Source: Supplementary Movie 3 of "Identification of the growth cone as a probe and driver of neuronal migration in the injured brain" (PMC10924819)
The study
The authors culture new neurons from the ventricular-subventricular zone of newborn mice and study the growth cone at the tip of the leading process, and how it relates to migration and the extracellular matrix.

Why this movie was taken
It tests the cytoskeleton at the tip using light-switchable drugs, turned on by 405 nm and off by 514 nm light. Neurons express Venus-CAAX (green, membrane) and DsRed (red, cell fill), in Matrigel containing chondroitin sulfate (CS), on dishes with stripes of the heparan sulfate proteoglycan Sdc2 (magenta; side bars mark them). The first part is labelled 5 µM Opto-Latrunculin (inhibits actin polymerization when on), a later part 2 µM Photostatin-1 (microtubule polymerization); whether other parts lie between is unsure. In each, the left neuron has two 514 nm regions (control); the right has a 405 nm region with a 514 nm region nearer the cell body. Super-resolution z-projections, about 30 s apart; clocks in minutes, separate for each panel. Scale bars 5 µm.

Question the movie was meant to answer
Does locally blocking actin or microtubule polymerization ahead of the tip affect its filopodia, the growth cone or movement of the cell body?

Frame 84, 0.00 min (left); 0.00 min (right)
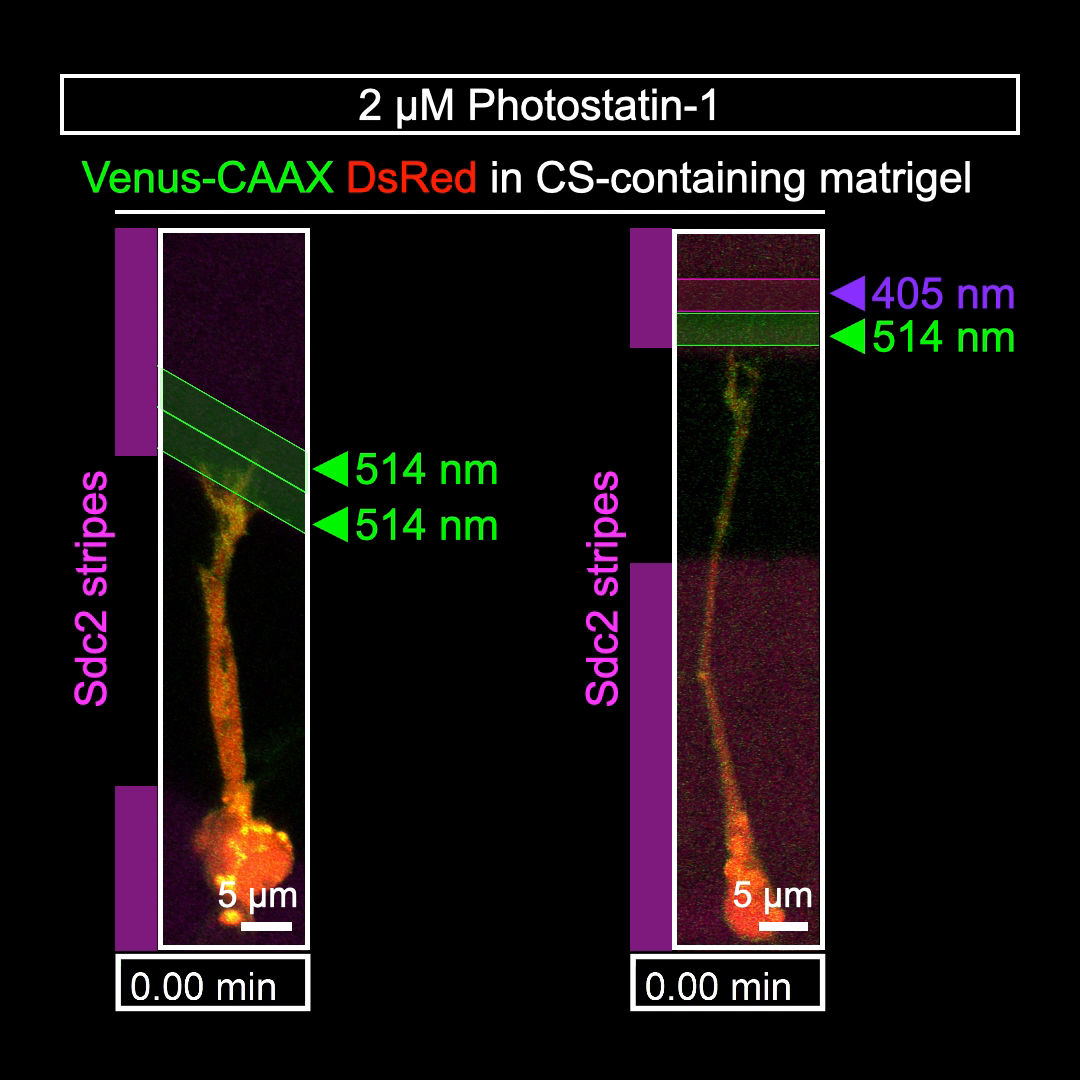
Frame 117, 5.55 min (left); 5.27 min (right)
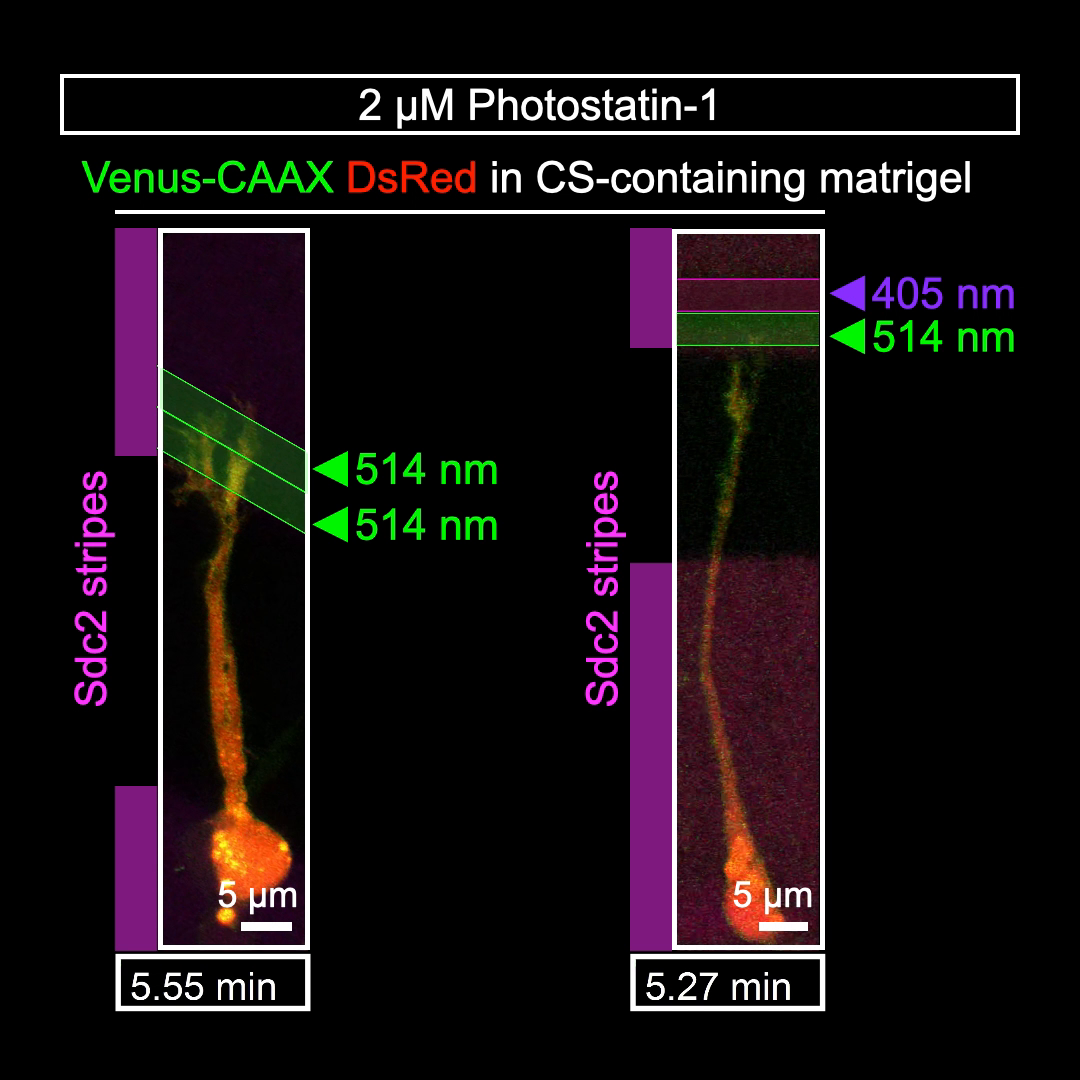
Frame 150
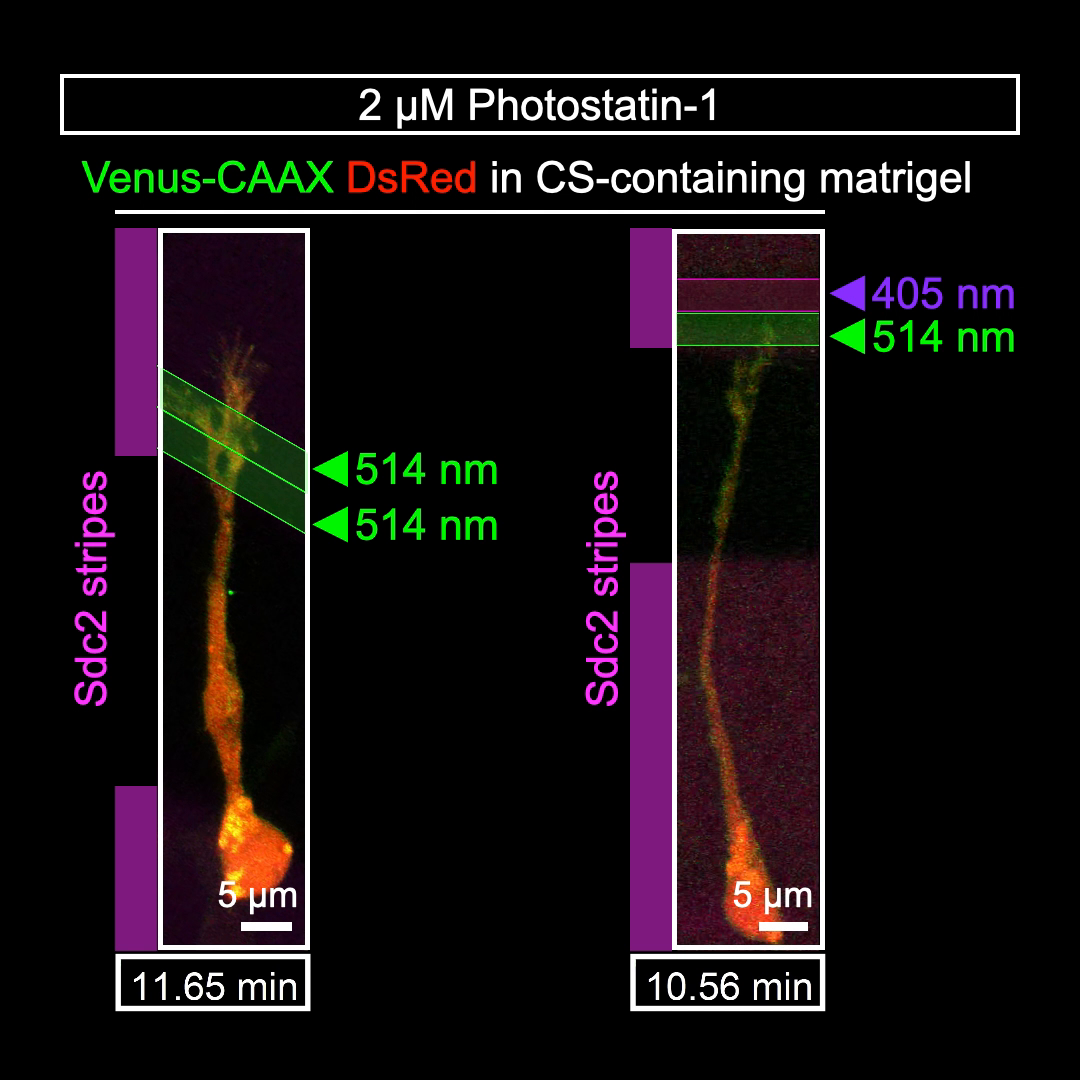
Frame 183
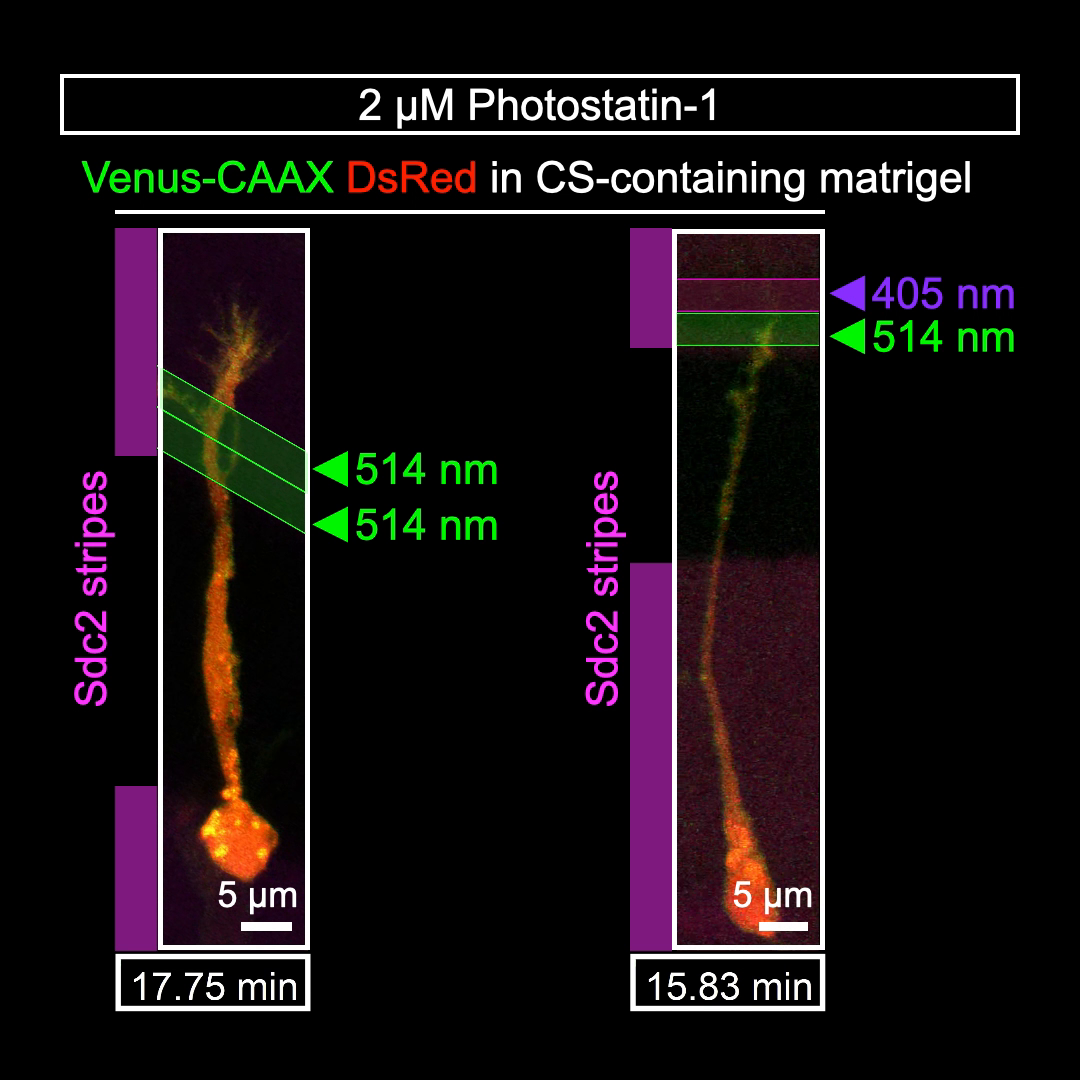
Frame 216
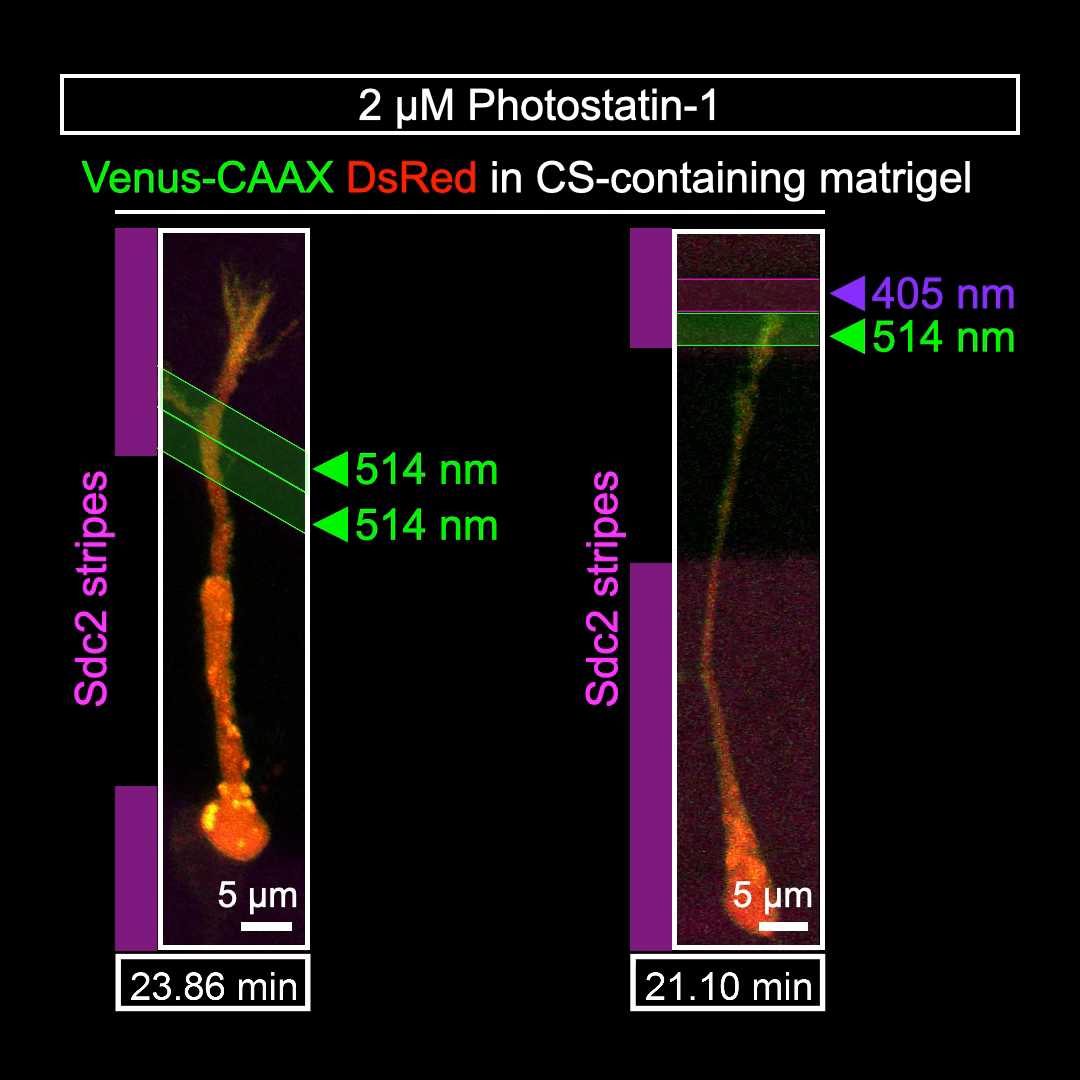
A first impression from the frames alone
The somal neck sits at the Sdc2 stripe edge, so the matrix border may set where the cell body must squeeze. Seen: the neck and its Venus-CAAX-rich collar stay level with the end of the stripe bar for most of the recording. The cell body then passes through that place, leaving the patches near it. In the other control, the hourglass waist (frame 42) also forms within a few µm of the stripe edge. Inference: the change from permissive Sdc2 to CS-rich gel may fix the constriction, through lost adhesion, a tighter gel or local contractility. The notes treat the neck as a property of the cell only. If real, the matrix border gates the soma as well as the growth cone.

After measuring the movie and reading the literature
A fixed neuronal neck, not matrix-border specific
One migrating neuron's cell body squeezed through a narrow neck that stayed in one place about 4 µm beyond a matrix stripe, but similar necks form in the same study away from any stripe and three pictured neurons crossed or straddled stripe edges without a sharp neck, so a border cause is not supported.

As a newborn neuron migrates, its bulky cell body must follow a thin leading process. The first reader noticed that one neuron's neck stayed level with the end of an Sdc2 stripe and asked whether the matrix border sets where the body squeezes.

The tests that would settle this could not be run: many filmed crossings, several stripe angles, and necks tracked on uniform Sdc2. My attempt to track a neck without stripes in Movie 1 gave no output.

Seen: in 1 of 2 control neurons (Photostatin) a narrowing stays at y 774-786 px in most sampled frames from 84 to 234 while the rear of the cell advances about 7.5 µm or more. It widens from about 1.4 to 3.5 µm as the body passes, then narrows. The stripe edge does not drift.

The match to the border is looser than it looks. The magenta bar marks the stripe only at the left margin. The fluorescence edge is oblique, 4-5 µm wide, and below the neck lies at y about 826, so the neck is about 4 µm beyond it, on uncoated glass. In the Opto-Latrunculin control the early neck, and by eye the brief hourglass of frames 37-42, lie about 3-4 µm outside. So 2 of 2 somata crossing in this movie narrow at a similar distance; this speaks for the border idea.

Against it, 3 of 4 neurons in Fig. 1k-n show hourglass or beaded bodies without Sdc2 stripes. Three of three pictured neurons inspected (Fig. 3b, 2l, 2o) cross or straddle a rear Sdc2 edge without a sharp waist; these are sparse stills judged by eye, so a brief waist could be missed. In 3 of 3 other filmed Sdc2-stripe neurons the soma shoulder lies about 9-31 µm inside the stripe, but none crossed. The stripe is a coat on glass with the gel over both zones.

Untested are cause and mechanism. Selecting neurons whose tips touch the next stripe may place bodies near the rear edge, and dim cells lie beside both waists at unknown depth. I favour intrinsic squeezing into a held proximal process (about 65%), over a local obstacle (20%) or a border effect (15%).

The source prints these waists in Fig. 3c and 3e, but no passage I read measures them. The nearest other opened paper, PMC11790904, describes soma translocation against barriers in Matrigel. What remains new is one measured fixed waist near, not at, an edge.

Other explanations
A. Matrix edge fixes the waist through loss of adhesion outside the coat (about 15%). For: 2 of 2 crossing somata in this movie, waist at the foot of the coat gradient. Against: 3 of 3 pictured crossings or straddles without a sharp waist; 3 of 4 neurons constricted without stripes. Adhesion untested.
B. Neighbouring cell or local gel obstacle pins the neck (about 20%). For: 2 of 2 control neurons have a dim cell beside the waist, and in PST-1 a dim process reaches the neck at y about 730-770. Against: depth unknown in z-projections; the process fades while the waist persists.
C. Layout artefact: shown for the exact level match, since the bar end marks only the left margin of an oblique edge. It does not explain the remaining 4 µm proximity.
D. PST-1 effect: cannot be excluded for that one cell; drug is held off with 514 nm and similar shapes occur without drug in Fig. 1k, m, n.

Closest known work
Nearest opened: PMC10924819, the source: same cells; shows the waist in Fig. 3c/3e without measuring it, and constrictions without Sdc2 stripes in Fig. 1k, m, n. New here is only the measurement that one waist is fixed about 4 µm outside the oblique edge.
PMC11790904 (opened in passages): olfactory interneurons in 3D Matrigel; leading-process extension raises membrane tension and activates rear actomyosin, moving the soma against surrounding barriers. Same cell class and step; no stripe border or neck position in the passages read.
PMC3062553 (abstract only): endocytosis and adhesion proteins just proximal to the soma regulate soma translocation.
PMC5331215 and PMC4289176 (abstracts only): proximal leading-process cytoskeleton in granule-neuron nucleokinesis.
In 6 searches no title or opening described a neuronal soma constriction placed by a matrix stripe edge.

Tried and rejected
Horizontal edge: rejected, it is oblique. Stage drift as cause of fixity: edge fit does not move. Automatic width minimum on the Opto-Lat hourglass: missed a waist visible by eye, so no negative is drawn from it. Movie 2 width minima: one recurs at y 771-781, about 9-10 µm inside the stripe, in 6 of 13 sampled frames, but a side branch lies there and may create it; not counted. The Movie 1 width-over-time script returned no output, so fixity of necks on uniform substrate is untested.

